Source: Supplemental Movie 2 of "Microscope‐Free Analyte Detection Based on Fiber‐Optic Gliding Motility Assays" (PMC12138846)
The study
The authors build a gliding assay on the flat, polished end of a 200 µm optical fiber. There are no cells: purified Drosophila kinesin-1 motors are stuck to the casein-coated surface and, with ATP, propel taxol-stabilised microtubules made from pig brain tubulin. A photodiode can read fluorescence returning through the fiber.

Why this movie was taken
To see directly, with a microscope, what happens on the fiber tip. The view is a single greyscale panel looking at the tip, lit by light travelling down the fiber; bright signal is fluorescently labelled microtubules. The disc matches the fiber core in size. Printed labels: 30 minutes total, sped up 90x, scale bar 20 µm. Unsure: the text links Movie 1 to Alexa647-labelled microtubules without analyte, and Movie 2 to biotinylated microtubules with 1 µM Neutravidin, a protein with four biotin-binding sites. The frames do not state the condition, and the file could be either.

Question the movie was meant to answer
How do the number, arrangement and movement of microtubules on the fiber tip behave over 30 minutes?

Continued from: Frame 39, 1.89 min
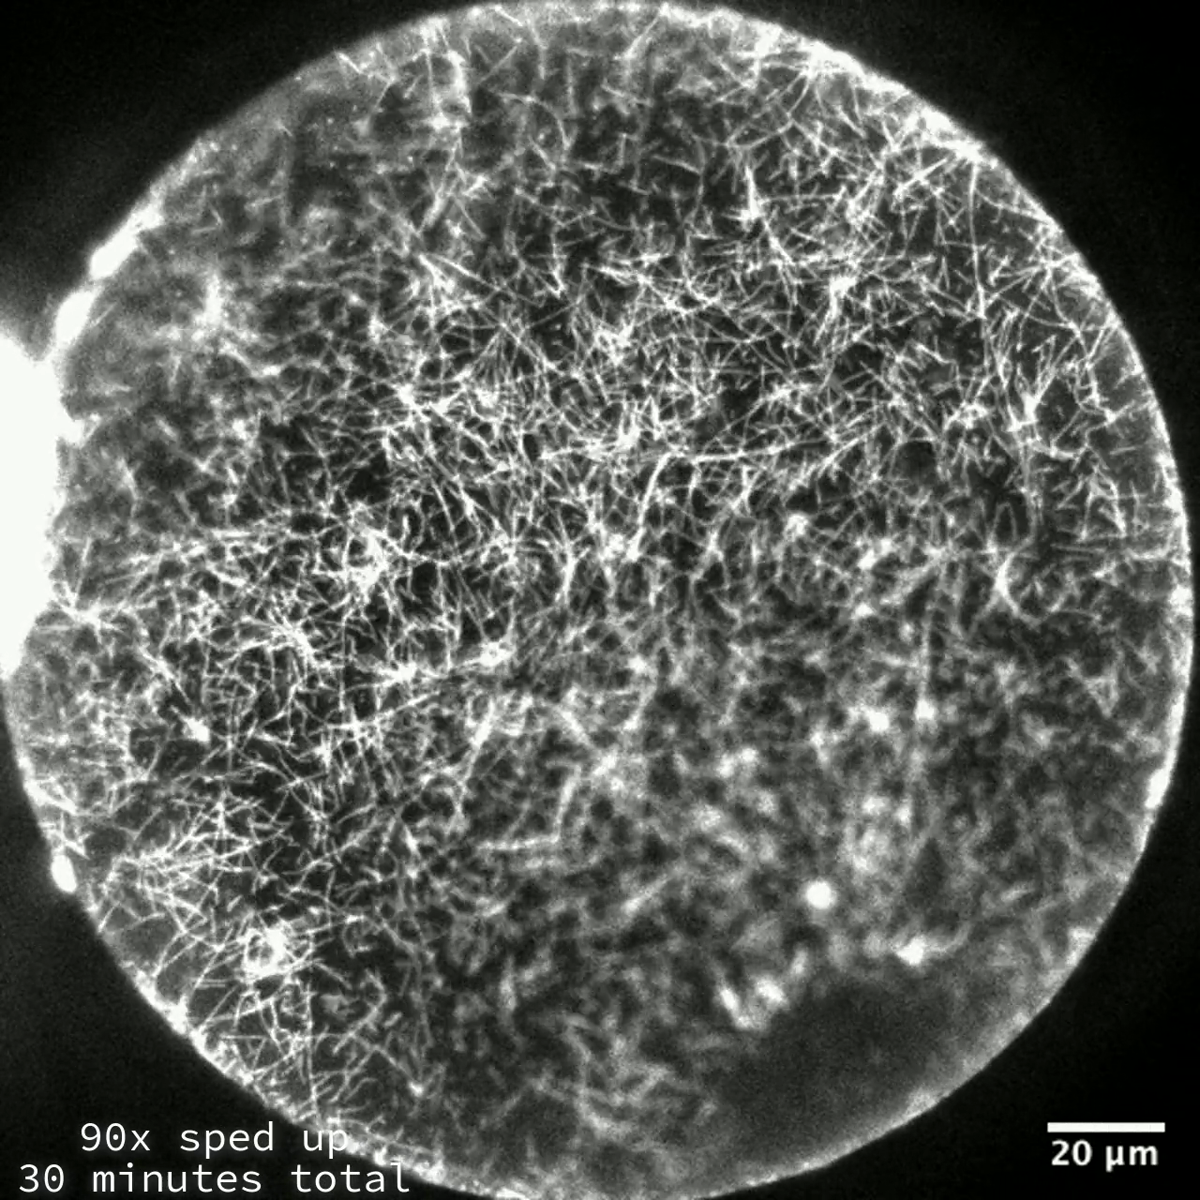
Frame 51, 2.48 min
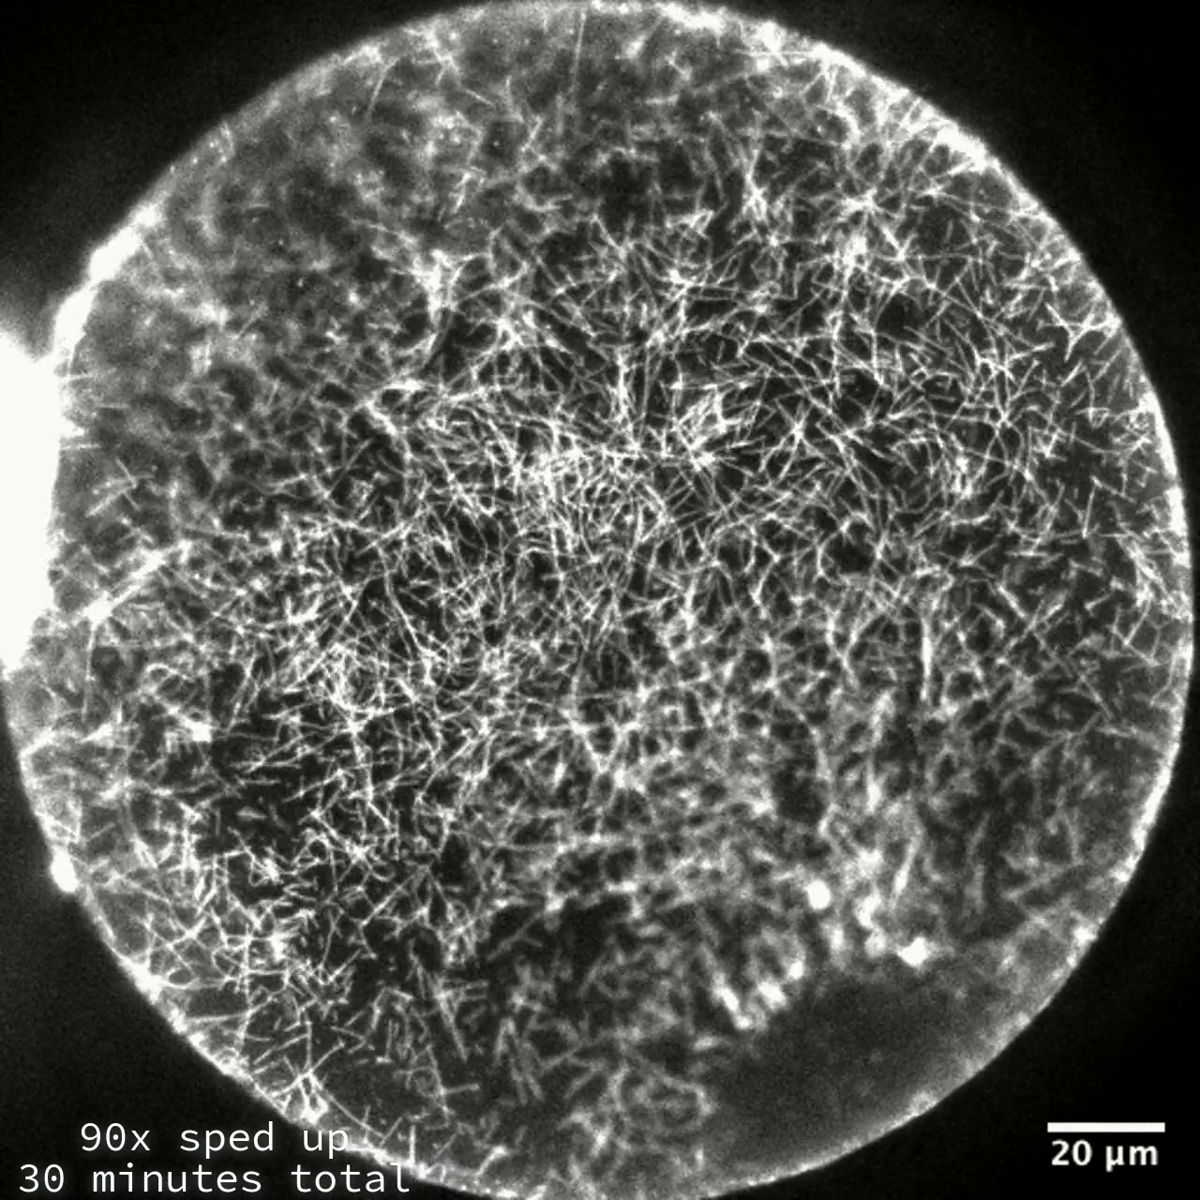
The motor carpet now pulls apart several gatherings that had looked stable. The compact node left of centre loosens into a smaller star by about 2.2 min and is gone by 2.4 min, and the lower-left cluster opens into separate, crossing filaments. The strand joining two bright points below the node disperses too. Their contacts were therefore reversible, which weakens my suggestion that lasting nodes imply sticking: crowding and collisions may have been enough, although weak links that motors can break remain possible.

Filaments meanwhile accumulate near the centre, where a dense, partly aligned patch becomes clear from about 2.2 min. Probably traffic jams keep dissolving and re-forming elsewhere.

Not every gathering turns over. A node above and left of centre survives the whole interval, as do a bright spot near the left rim and the strands beside the dark patch, so adhesion or inactive motors remain plausible there. Sharper filaments on the lower right reflect a focus shift. In-focus filament density barely changes during this interval, staying a little below its starting level.

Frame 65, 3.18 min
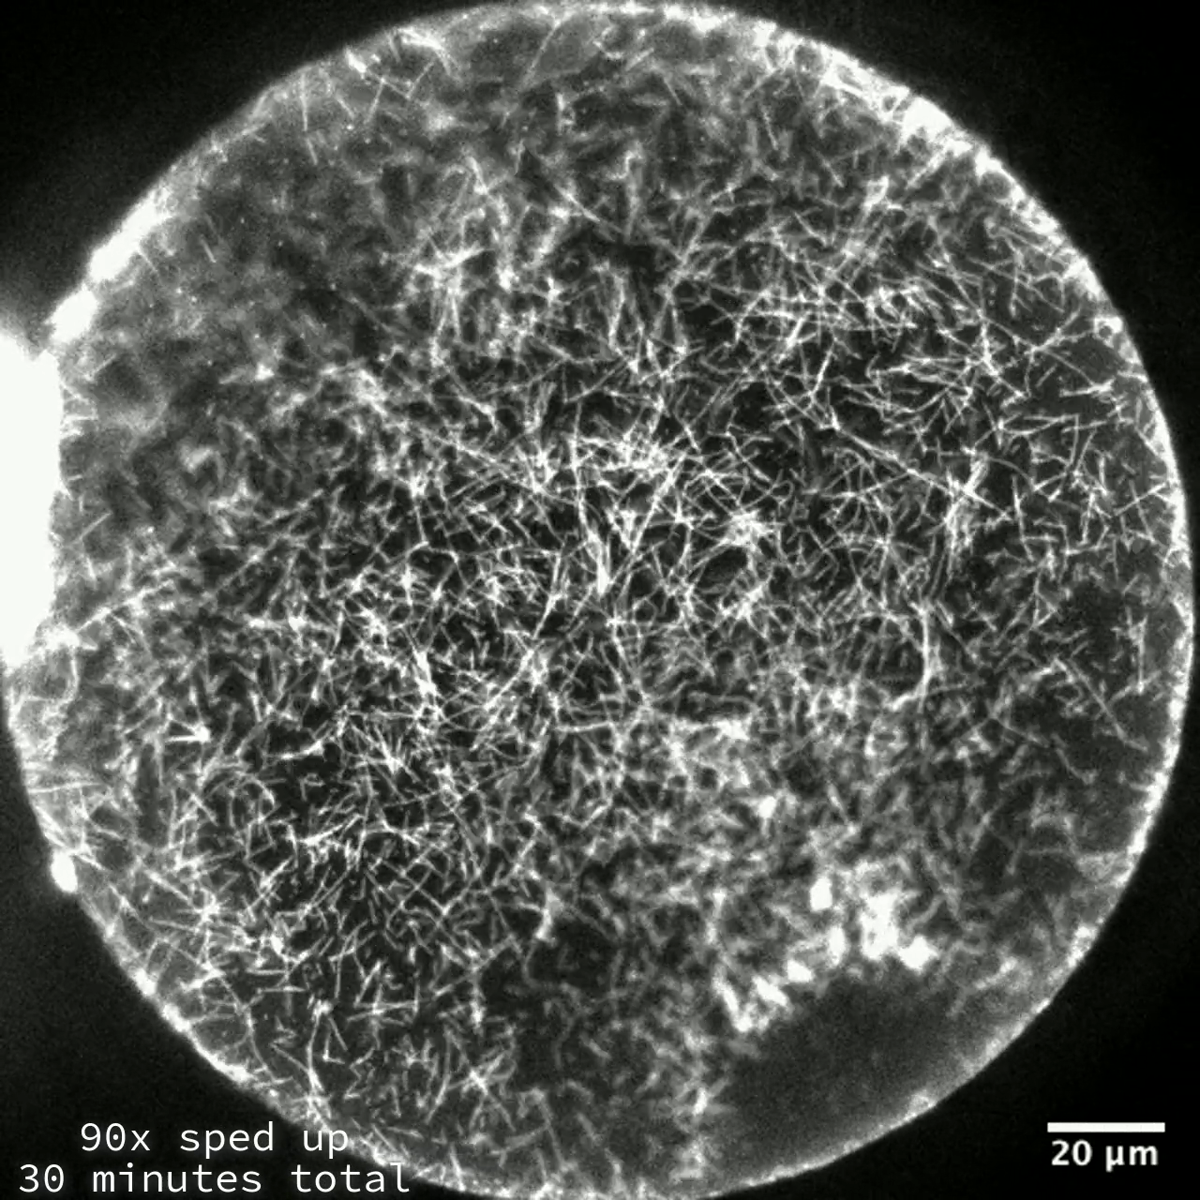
The kinesin carpet dissolves the dense central patch while a new, tighter gathering forms beside it. The patch holds together until about 2.6 min, then its partly aligned filaments spread into a looser band with filaments fanning out at several angles. Just right of centre, a compact star appears by 2.93 min and lasts through 3.18 min, while its neighbours keep changing places. Filaments probably met there and blocked one another; a small aggregate could also hold them, but 15 seconds is too short to tell. The node above and left of centre loses its compact form, so it too was reversible.

By contrast, bright material thickens along the edge of the dark patch, around strands that stay put. Moving filaments may be catching on this immobile material, although a focus change could contribute. The dark patch gains no visible filaments.

In the best-focused areas the tip now carries about a fifth less filament length per area than at the start. Overlaps hide more filaments when the layer is dense, so the real loss is probably larger; where the filaments went is not visible.

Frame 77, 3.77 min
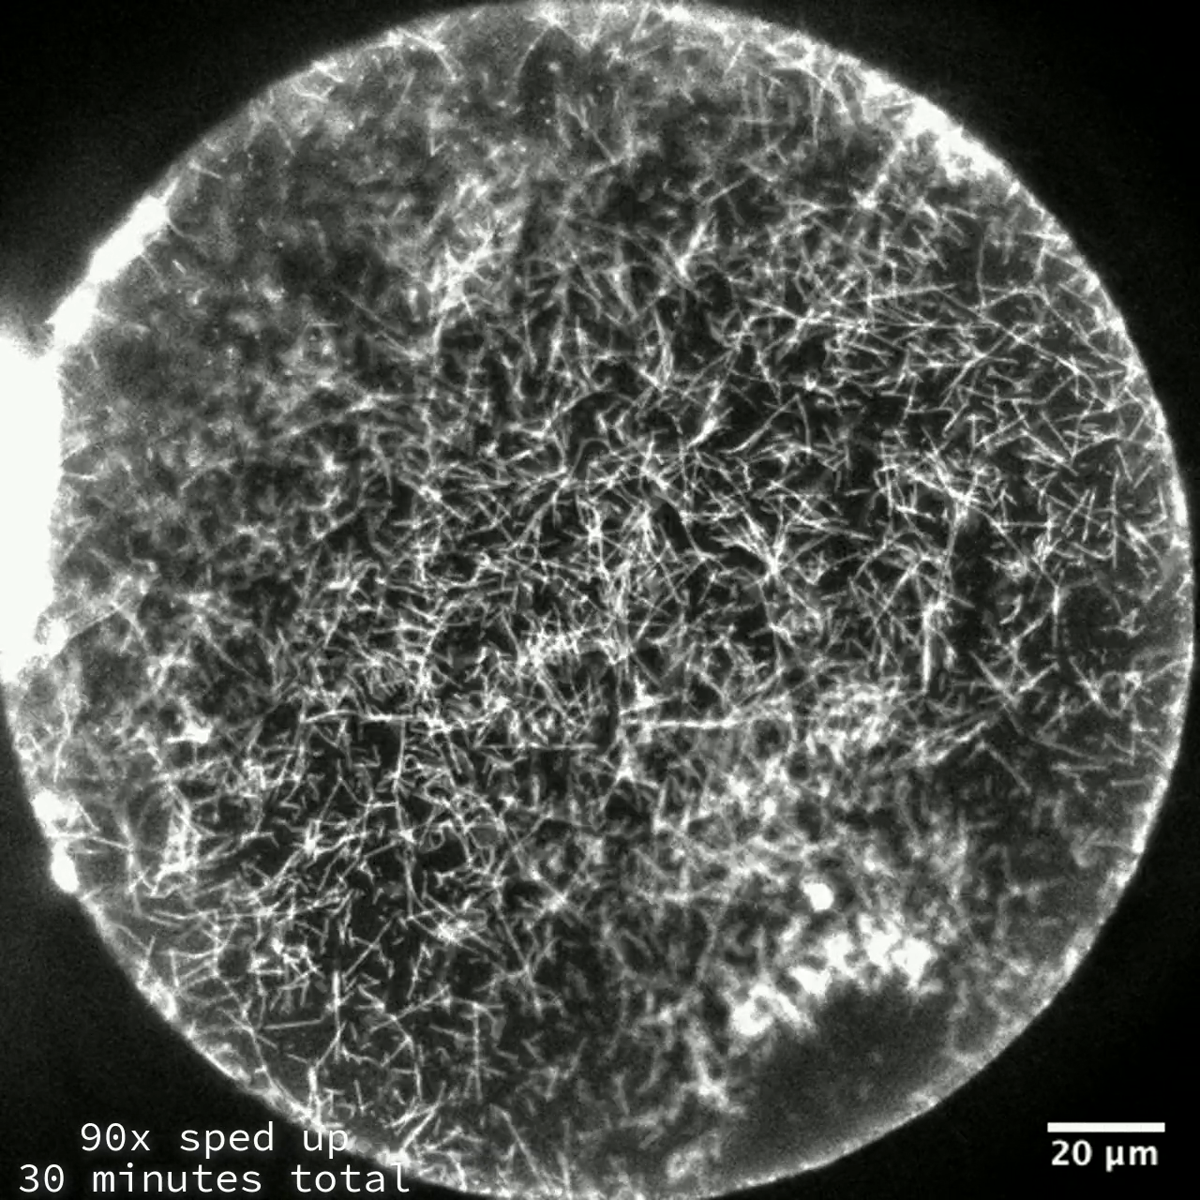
The kinesin carpet undoes the gatherings of the last interval within seconds and builds others beside them. The compact star right of centre is no longer distinct by about 3.4 min, so its filaments were not firmly joined. Out of the loosening central band, filaments converge on a star-shaped node just above the centre, clearest at 3.38-3.48 min, which has largely spread apart by 3.77 min. A tight convergence below it lasts until about 3.58 min, then disperses. By 3.68 min a row of short, roughly parallel filaments has gathered below centre, and another star lies right of centre. Lifetimes of tens of seconds fit crowding and collisions; weak links that motors can break are not excluded.

Two straight strands, about 20-30 µm long, also become distinct across the lower centre. Several filaments have probably aligned end to end or overlapped, though sharper focus may help reveal them.

Bright material along the dark patch stays in place, supporting adhesion there. Overall filament number has not clearly changed.

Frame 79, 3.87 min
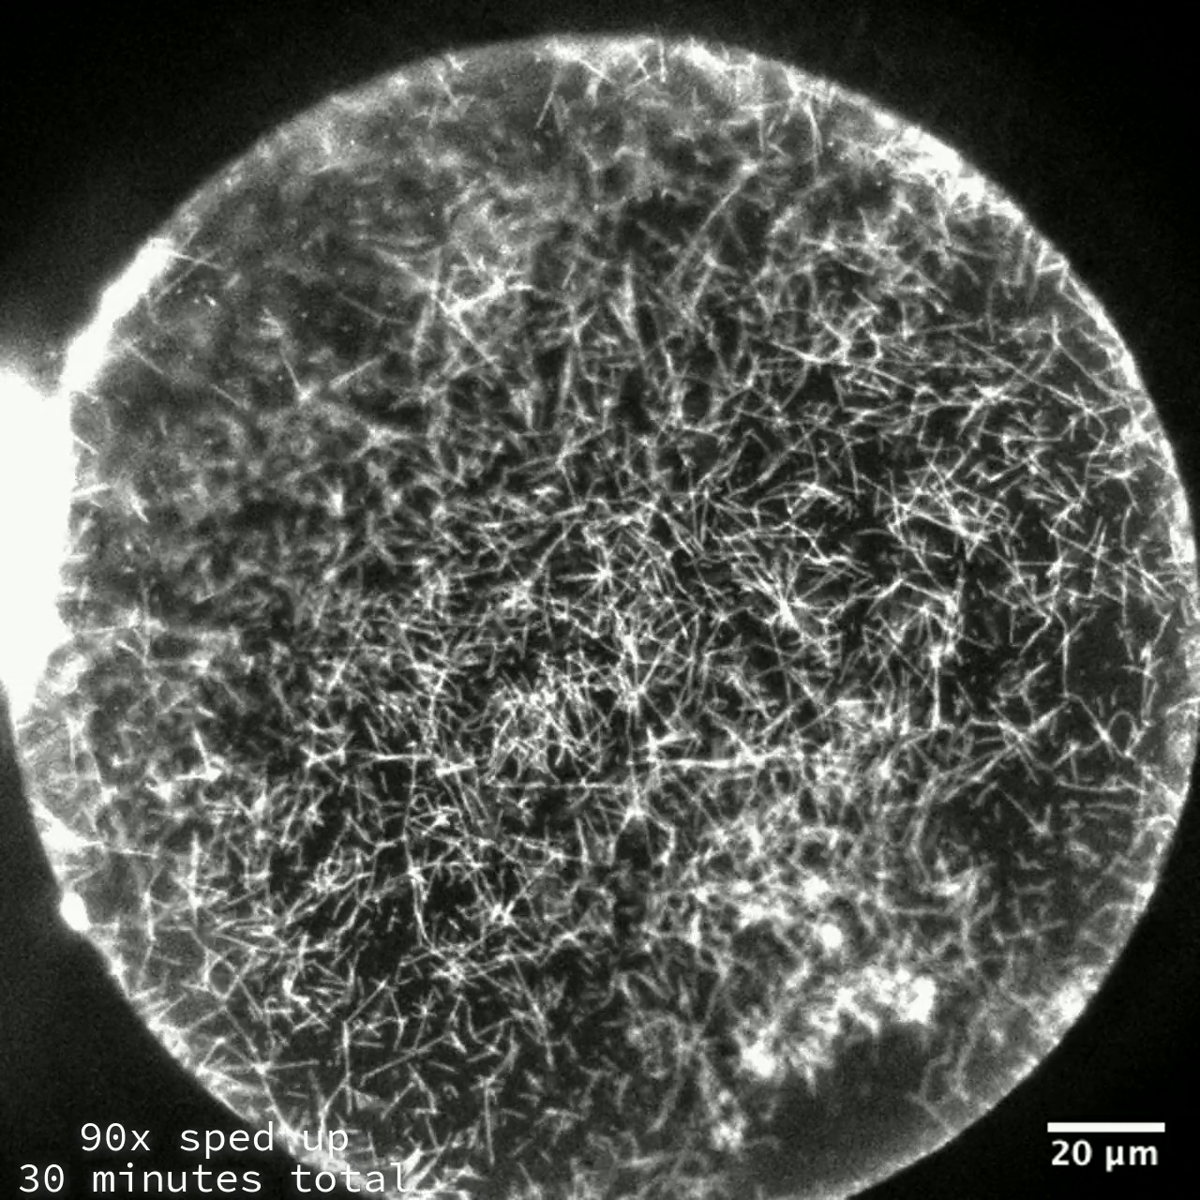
The kinesin carpet is working slowly enough that most microtubules remain recognisable over these 6 seconds. The fiber shifts by about 7 µm, but once that is allowed for, many filaments toward the right rim match: the upright strand, the X-shaped crossing beside it and several single filaments. At the roughly 0.35-0.4 µm/s measured earlier in this movie a filament advances only about 2 µm in this time, so one several micrometres long still overlaps its old outline while gliding normally. A match over 6 seconds therefore does not show arrest. Some filaments are probably stalled as well, by inactive motors, surface sticking or crowding, but this pair of frames cannot separate the two.

The star right of centre and the straight strands in the lower centre also persist, while the parallel group below centre looks looser and its filaments cross more.

Better focus at lower right resolves the mesh into filaments, some curved or wavy. Motors may have buckled them by pushing against a pinned leading end, though I did not see them bend. Sharper filaments there are not evidence of landing.

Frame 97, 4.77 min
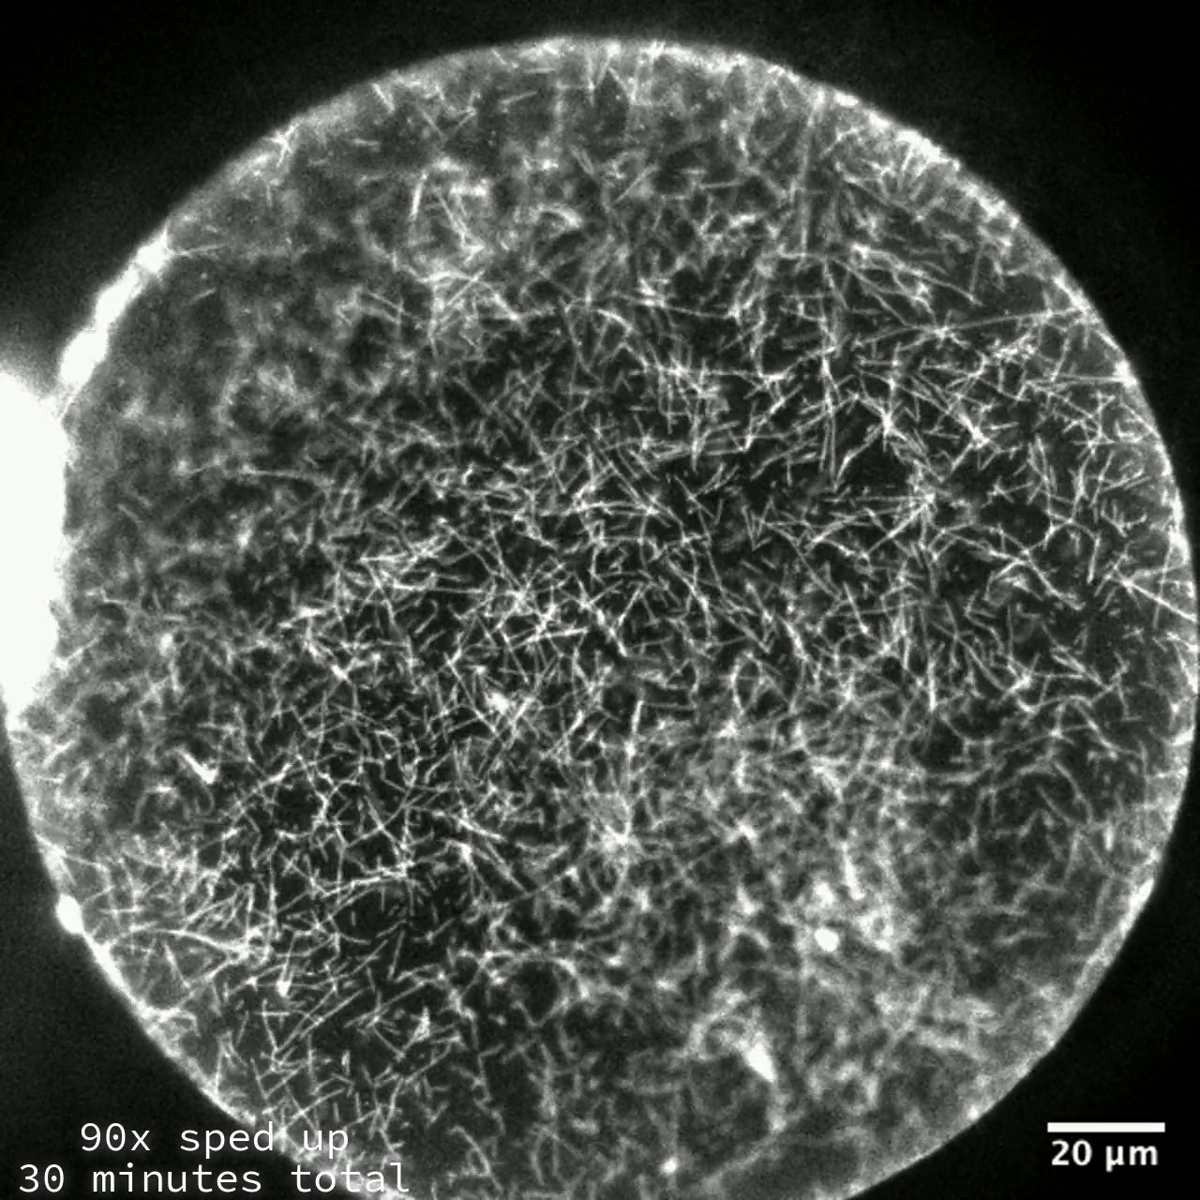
Microtubules spread into the dark patch near the lower right rim as the bright material along its edge comes apart. The filling is quick: signal inside the patch is about two-fifths of that around it at 3.97 min and about four-fifths by 4.37 min, with separate filaments visible in the former gap. The right-hand part of the edge band is gone by then, and by 4.77 min a hazy mesh covers most of the gap. Softer focus hides detail there, but a nearby round spot stays bright throughout, so defocus alone is unlikely. Motors probably carried filaments in, so the surface there may have been usable but blocked; a small trapped bubble or drop that gave way could explain the patch's smooth edge and sudden filling, but that is a guess. Only the round spot and one compact clump persist, perhaps as stuck aggregates.

Elsewhere the parallel group below centre disperses by about 4.17 min, and the thicker straight strand frays from about 4.32 min and is lost by the end. The upright strand and X-shaped crossing near the right rim are also gone. Such reversibility favours crowding or breakable contacts over permanent links. In the best-focused areas, filament length per area has fallen further, to about 30% below the start, so filling the patch does not offset the loss elsewhere.

